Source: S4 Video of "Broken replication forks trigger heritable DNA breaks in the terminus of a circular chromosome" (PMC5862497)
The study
The authors use genome sequencing and live microscopy to study how E. coli mutants affected in DNA double-strand break repair or in degradation of broken DNA ends maintain the chromosome terminus, the region opposite the replication origin, as cells grow and divide.

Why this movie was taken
It shows the recA recD double mutant, one of several genotypes compared. It lacks RecA, needed for homologous recombination, and RecD, needed for the exonuclease (Exo V) activity of RecBCD. Cells constitutively make yGFP-ParB (green), which binds a parS site inserted at ydeV, between dif and terC in the terminus; each bound site can appear as a green focus. The magenta channel is not explained; it is probably a transmitted-light image showing cell outlines. Single panel: live cells on an M9 glucose agarose pad at 30°C, one picture every 10 min, 61 frames (about 10 h). The printed number is the frame number, not a time. Scale bar 2 µm.

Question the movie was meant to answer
How do the number and position of terminus foci in each cell behave during growth and division, and how do related cells compare over successive generations?

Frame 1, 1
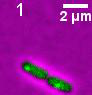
These are two E. coli cells lying end to end, probably sisters from a recent division, since each is only a little over 2 µm long and a narrow constriction separates them. Each carries a circular chromosome copied from the origin in both directions, so the terminus is duplicated last. In wild-type cells the terminus usually starts near the new pole, moves to mid-cell, and stays there until the two copies separate around division, helped by MatP and the FtsK translocase. yGFP-ParB bound to parS at ydeV marks this region, while unbound protein fills the cytoplasm.

A broken chromosome is normally processed by RecBCD and repaired by RecA. Without RecA, these cells cannot recombine the break; without RecD, RecBC can still unwind DNA but lacks Exo V degradation. The movie therefore tests whether each descendant keeps its terminus. A lost focus beside a persistent cytoplasmic signal would suggest a missing parS site rather than missing reporter.

For now both cells appear to hold one clear terminus focus, consistent with one unduplicated or unseparated copy each. One sister's focus is near mid-cell; the other's lies near the pole away from its sister, an unusual place for a newborn if the junction is the new pole. One frame cannot say whether that matters.

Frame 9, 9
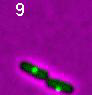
Both sisters keep one visible terminus focus, so neither shows terminus loss or separated copies after 80 minutes. In one, the terminus stayed near the outer pole for most of the interval, then moved to mid-cell within the last 10 minutes. In the other, it shifted from near mid-cell toward the sister junction, then returned to the middle part of the cell, where it now lies against one side.

Mid-cell is where the terminus normally waits for completion of replication and division, probably held by MatP's link to the division machinery. The earlier central focus was therefore not yet a stable mid-cell position. The move from the outer pole could be a delayed version of normal repositioning, but one picture does not show that it will stay.

The cells lengthened only about 10%, slow even for 30°C on glucose, perhaps from adaptation to the pad or poor growth without RecA. Cytoplasmic yGFP-ParB is dimmer than at the start but rose and fell on the way, so display scaling is a likelier reason than falling protein; the clear foci show parS is still present.

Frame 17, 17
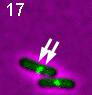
Both sisters have now probably copied the terminus, and each holds the products together at mid-cell. The sister whose terminus lay against its side at clock 9 split its focus first: within about 40 minutes the focus stretched across the cell's width and resolved into two, which the authors mark with arrows at 14. By 17 they look merged again, so the copies probably remain close together and are only sometimes resolvable. The sister whose terminus had come from the outer pole followed, with a focus that lengthened at times and is marked as double only at 17. The replication fork has therefore probably passed ydeV in both, with resolvable copies appearing about 30 minutes apart.

The early pair lay across the cell's width rather than along its length, so the copies had come apart locally without moving toward the two future daughters. That fits sister termini held at the division site, probably by MatP and residual links between the DNA copies, until septation; neither cell is clearly constricting yet. Mid-cell positioning has now proved stable in both.

Each cell lengthened by roughly 20%, about twice as much as in the previous 80 minutes, so the earlier slow growth was more likely adaptation to the pad than lasting poor growth. Their facing poles slipped past each other, confirming complete separation. Neither cell has lost its terminus.

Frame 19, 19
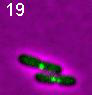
The sister that copied its terminus first is now moving the two copies apart along its length, toward its two future daughters. Its focus was a single mid-cell blob until the last 10 minutes, then resolved into two, about 0.4 µm apart near the centre, where the cell is bending and beginning to narrow. Septum assembly has probably started there, and in wild-type cells FtsK at the septum pumps DNA toward each daughter while topoisomerase IV unlinks the copies. This axial split, unlike the crosswise one at 14, has the direction expected of segregation, but the copies are still close enough to come back together. One focus is brighter, but focal depth could explain that.

The other sister's two-lobed focus at 17 has closed back into one compact mid-cell focus, so its copies are probably still paired; it keeps its lag of a few frames.

Both cells lengthened by roughly 10–17%, so growth is steady. Both future daughters of the first cell could receive a terminus, but septation, when trapped DNA could break, is incomplete.

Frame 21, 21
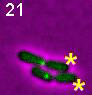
Both sisters are dividing unequally in terminus content: each now has a deep constriction, with a focus in only one daughter. In the cell that segregated first, one copy lay at the closing septum at 20 and the other about 0.5 µm inside one daughter, with similar brightness; ten minutes later that daughter shows none, and the other holds one bright focus clear of the septum. So lengthwise separation did not secure a terminus for both. The second sister never showed copies separating along its length; its focus stayed beside the septum on one side, leaving the other daughter without one.

The authors' asterisks mark these two focus-less daughters, whose cytoplasmic yGFP-ParB persists, so parS has probably been lost rather than the reporter. The septum may have broken trapped DNA that RecA cannot repair, though defocus, or both copies returning to one daughter, remains possible. In recB mutants, terminus DNA is lost in just this way, after its duplication, at division and in one daughter only, and the defect usually passes to the progeny (PMC5638614). Matching loss in two sisters hints at a defect inherited from their mother, but two divisions cannot prove it.

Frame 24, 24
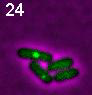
Both divisions are now complete, and the sisters within each pair follow different courses. The daughters that kept a terminus are handling it like newborn cells. In one, the focus leaves the new pole and reaches mid-cell within about 20 minutes, staying there as a compact bright spot, much faster than its mother did. In its cousin, the focus drifts along one side but still lies nearer the new pole.

The two daughters marked as focus-less have shown none in any picture for 30 minutes, which makes defocus an unlikely explanation and parS loss more likely. Their cytoplasmic yGFP-ParB is even and somewhat brighter than in their sisters in the same pictures, as expected if the protein has no parS to gather on. They have lengthened by only about 5–10% by outline, against 20–30% for their sisters. In recB mutants, this arrest comes from degradation of hipAB, the toxin–antitoxin locus near dif, which lets the HipA toxin block translation (PMC5638614); the same may be starting here. Without Exo V, the missing terminus was probably lost through other nucleases, or both copies went to one sister.

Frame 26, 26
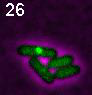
Both daughters that kept a terminus now hold it at or near mid-cell. The cousin that lagged at clock 24 moved its focus from about a third of the way along the cell to almost the centre, mostly within the first 10 minutes. This looks like normal repositioning, so inheriting a terminus from an unequal division has not prevented it.

The two termini differ in strength, however. One stays compact and very bright, while the repositioned focus fades until it barely exceeds cytoplasmic yGFP-ParB. It may have left the focal plane, or less ParB may be loaded around parS; loss of the site is possible but cannot be judged yet.

The two focus-less daughters still show only diffuse yGFP-ParB, strengthening the case for lasting parS loss. One scarcely lengthened and the other gained roughly 7%, against roughly 9–14% in the cells with foci. They therefore remain alive enough to grow but slowly, as expected if RecA-independent processing leaves their chromosomes incomplete.

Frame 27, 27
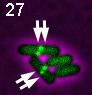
Both terminus-bearing cousins now probably hold two copied termini at mid-cell, so each has completed replication past ydeV on an apparently intact template. In one, the single very bright focus of ten minutes ago has resolved into two smaller ones on opposite sides of the cell; it may already have contained both copies, too close to resolve. In the other, two clear foci replace the faint spot, so its fading at 26 was temporary, probably from focal depth or weak ParB loading, and not parS loss.

Both pairs, marked by the authors' arrows, lie mainly across the cell's width, as their mother's did at 14. The copies are therefore separating locally while remaining at the future division site, probably held by MatP and residual DNA links. The cousins resolve in the same frame, without their mothers' lag.

The two focus-less cells still show only diffuse yGFP-ParB and barely lengthen. Whether the new pairs will be shared equally remains open.

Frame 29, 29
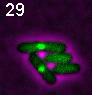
Both terminus-bearing cousins have brought their two terminus copies back together at mid-cell, so the crosswise split of 20 minutes ago was again not the final segregation. One cousin's pair had largely fused after 10 minutes and is now a single bright spot, slightly drawn out along the cell. The other's stayed resolvable longer, then collapsed into one compact focus. Each merged focus looks brighter than either separate one, favouring two overlapping parS sites over loss of one copy, though brightness alone cannot prove it.

The copies are probably still tethered by MatP and unresolved catenanes, moving apart and together until division-linked FtsK and topoisomerase IV separate them. Both mothers also passed through a single-focus stage before dividing unequally, so equal sharing remains uncertain.

These cousins lengthened roughly 15–20%, without clear constriction yet. The focus-less cells grew only a few percent and still form no stable focus, consistent with lasting parS loss.

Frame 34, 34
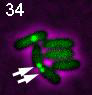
The cousins' fates have now diverged. One has repeated its mother's unequal division: its terminus focus stayed just on one side of the closing septum and never separated into both halves, and the other daughter, marked by the authors' asterisk, shows only diffuse yGFP-ParB through 34. The daughter that kept the terminus then moved it from the new pole to near mid-cell within about 20 minutes, so normal repositioning still works.

Its cousin kept one compact focus longer, then resolved two copies along its length within ten minutes. They now flank the constriction, one in each half and slightly closer together than ten minutes earlier, so both daughters may inherit a terminus. Their grandmother also looked this way at 19 before losing one, so septation remains the test.

Loss recurring in one line suggests that the terminus-keeping daughter can pass on a lesion, perhaps a broken or tangled terminus cut again at the septum, which RecA cannot repair. The two older focus-less cells have barely grown.

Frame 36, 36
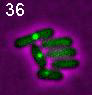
The cousin that separated its two termini along its length has now divided equally, the first division in this movie to give both daughters a visible terminus. The copies had hovered beside the septum, but within ten minutes the gap between them more than doubled. That abrupt release fits the final unlinking of the chromosomes, probably by FtsK and topoisomerase IV. The daughters now pivot apart at their new poles. One already has its focus near mid-cell; in the other, a dimmer focus lies about a third of the way from the new pole. Focal depth or weaker ParB loading could explain the dimness.

Since this cell came from an unequal division, keeping a terminus after such a division does not commit a lineage to losing one next time; any inherited lesion must act intermittently.

The terminus-bearing daughter of the unequal division has lengthened by about 15–20%, its very bright focus now at mid-cell. The three focus-less cells barely grow and remain diffuse, so the youngest now behaves like its older relatives.

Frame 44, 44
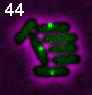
The line that had already lost a terminus at two successive divisions has now divided unequally a third time. Its bright mid-cell focus briefly resolved into two adjacent copies, marked by arrows; within 20 minutes only the daughter on one side of the septum had a focus. Its sister, marked by the asterisk, stays diffuse through 44, while the retained terminus moves from the new pole to near mid-cell.

Three losses in succession strengthen the case for an inherited lesion. One possibility is a linear chromosome arm from a broken replication fork, attached to an otherwise intact circle: septation would cut the arm, but the circle would pass the problem on.

The two daughters of the equal division lengthened by roughly 35–40% and now hold their termini near mid-cell. One focus vanished twice and returned, so brief absence is not loss, probably just focal depth. The three older focus-less cells grew far less and remain diffuse.

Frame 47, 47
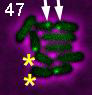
All three terminus-bearing cells have reached division, but only one is clearly sharing its terminus, and it is the one from the line that had lost a terminus three times running. Its bright mid-cell focus resolved crosswise, realigned along its length within ten minutes, and now its copies flank a deep constriction, one in each half (arrows). Each is dimmer than the original focus, as expected if ParB is now split between two separated parS sites; FtsK and topoisomerase IV are probably finishing the separation.

The other two cells never showed two resolved copies. Their single focus stayed on one side of the septum, leaving a sister with only diffuse yGFP-ParB (asterisks). One picture cannot exclude defocus in those sisters, but the pattern matches the earlier losses.

These two mothers are the daughters of the one equal division, so both have now divided unequally in the same generation. Loss can therefore return after skipping a generation, and in both sisters at once, through either a persistent lesion in each or new breaks. Meanwhile the repeatedly losing line may be escaping its defect, if both copies survive septation. The four older focus-less cells show no clear growth.

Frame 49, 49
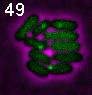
The cell that had placed one terminus on each side of its septum has now divided equally, the second such division in this movie, and it ends a run of three losses in its line. The two copies stayed about as far apart for the first ten minutes, then the gap grew by roughly half as the daughters narrowed at their junction. Each focus now lies about a third of the way in from the new pole, so both termini have left the septum, probably after FtsK and topoisomerase IV removed the last links. Whatever kept causing loss in this line was either repaired, shed or not triggered this time.

The other two divisions remain unequal. Their asterisked daughters stay diffuse over 20 minutes, which makes brief defocus less likely and parS loss more so. One retained terminus has begun to leave the new pole as its cell pivots away from its sister; the other shifts across the cell but still sits at the pole.

Of ten cells, four now show a terminus focus. The four older focus-less cells still show no clear growth; the two newborn ones are too young to judge.

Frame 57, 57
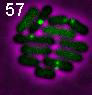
A recently focus-less cell has now divided, so losing the visible terminus does not stop growth at once. Born around 47 at about 1.9 µm, it lengthened by at least 60% and split after roughly 100 minutes, about as long as terminus-bearing cells take, leaving two daughters with only diffuse yGFP-ParB. The chromosome left in it, or proteins made before the loss, probably supported this cycle. The other cell that became focus-less at the same time also lengthened, by roughly a third since 49, without dividing; the four older focus-less cells still gain little.

Among the terminus-bearing cells, one from the last equal division held a single bright mid-cell focus until ten minutes ago. Its copies have now separated along its length and flank a deep constriction, so both daughters may inherit one. Its sister is also constricting, but its briefly double focus is again single beside the constriction, so its outcome is open.

The two retained termini from the unequal divisions both reached mid-cell. One now forms a crosswise pair, probably copied but unsegregated; the other stretched briefly, then became compact as its cell elongated.

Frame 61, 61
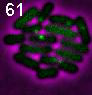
The two sisters from the last equal division have both divided equally again, so the line that had lost a terminus three times has now passed it to every cell for two generations, while a terminus-keeping cell from an unequal division has lost a terminus again. In the first sister, the separated copies moved off with the two daughters, although one is now faint. In the other, the single bright focus beside the septum dimmed, then resolved into two weaker foci, one per daughter, probably as FtsK and topoisomerase IV separated the copies late. A single focus at constriction therefore does not by itself predict loss.

The long cell never showed separated copies. It divided within 20 minutes of 57; one daughter took the focus, already near mid-cell, and the other stays diffuse. Two losses in a row fit a persistent lesion in this line, but cannot prove it. The remaining terminus-bearing cell held a single focus at its constriction until ten minutes ago; that has given way to weak signal on either side of a nearly closed septum, so it may be sharing its terminus, but one picture cannot settle it.

Counting that cell as one, eight of fourteen cells now lack a visible terminus; one recently born focus-less daughter is still lengthening, so decline remains gradual.

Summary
*E. coli* copies its terminus last, holds the copies at mid-cell, and separates them around septation. Here, without RecA and Exo V, many divisions left only one daughter with a visible terminus. Two probable sisters each held one yGFP-ParB focus at the start. After slow early growth, both divided unequally by frame 21 (200 min).

The terminus-keeping daughters still repositioned the focus to mid-cell, grew and divided. One divided unequally at 31 (300 min) and again at 38 (370 min); then its line divided equally by 49 (480 min), and both resulting cells did so again by 60 (590 min). The other divided equally at 35–36 (340–350 min), but both its daughters divided unequally at 47 (460 min), and one of their terminus-keeping daughters did so again at 59 (580 min). By my count, seven of eleven completed divisions of terminus-bearing cells were unequal.

Focus-less cells kept diffuse yGFP-ParB, so they probably lost parS. The older ones almost stopped growing, but one later one divided. Six of fourteen final cells kept a terminus; one of these was finishing constriction, perhaps sharing it.

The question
The movie answers the visible part clearly and the mechanism only partly. A cell typically brings its single focus to mid-cell, may show two transiently (14, 27), then either shares them lengthwise between daughters (34–36, 46–49, 57–61) or leaves one daughter without a focus (21, 31, 38, 47, 59). Focus-less cells did not regain a lasting focus. Terminus-keeping cells often lost a focus again: one line did so at three successive divisions, then shared its terminus for two generations. The authors' recA movie also shows losses followed by a return to normal division. Another branch divided equally and then lost a terminus in both daughters. So loss recurs but can end or restart. In recB mutants the loss also occurs at division, in one daughter, and about three-quarters of first events pass to the progeny (PMC5638614). One small family here cannot prove inheritance, show a DNA break, or exclude both copies entering one daughter.

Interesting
First, copied termini separated crosswise, then merged again before any lengthwise separation (14–17, 27–29). Elsewhere, sister termini stay paired through MatP, its partner ZapB and persisting catenanes (PMC7394560), which may explain it. I am fairly sure of the pattern, not the cause. Deleting matP or slowing topoisomerase IV in this mutant, with faster imaging, would test it.

Second, in one founder the copies had already moved apart lengthwise at 19–20, yet the copy lying inside one daughter was gone at 21, while the one at the septum apparently stayed with the other. The septum may have cut DNA linked to the missing copy, or that copy may have slipped back. Confidence is low at ten-minute intervals. In recB mutants blocking division strongly reduces terminus loss (PMC5638614); repeating that here, with labelled FtsZ, a second terminus marker and imaging every minute, would distinguish these.

Third, one focus-less cell lengthened by at least 60% and divided in about 100 minutes, while the four older ones barely grew. In recB mutants arrest follows loss of hipAB near dif, which frees the HipA toxin, and cells lacking hipA keep dividing after losing the focus (PMC5638614). DNA may therefore have been degraded as far as hipAB later, or not at all, in the dividing cell. I am confident of the difference in growth, less so of its cause. Deleting hipA, and marking sites at increasing distances from dif, would test it.

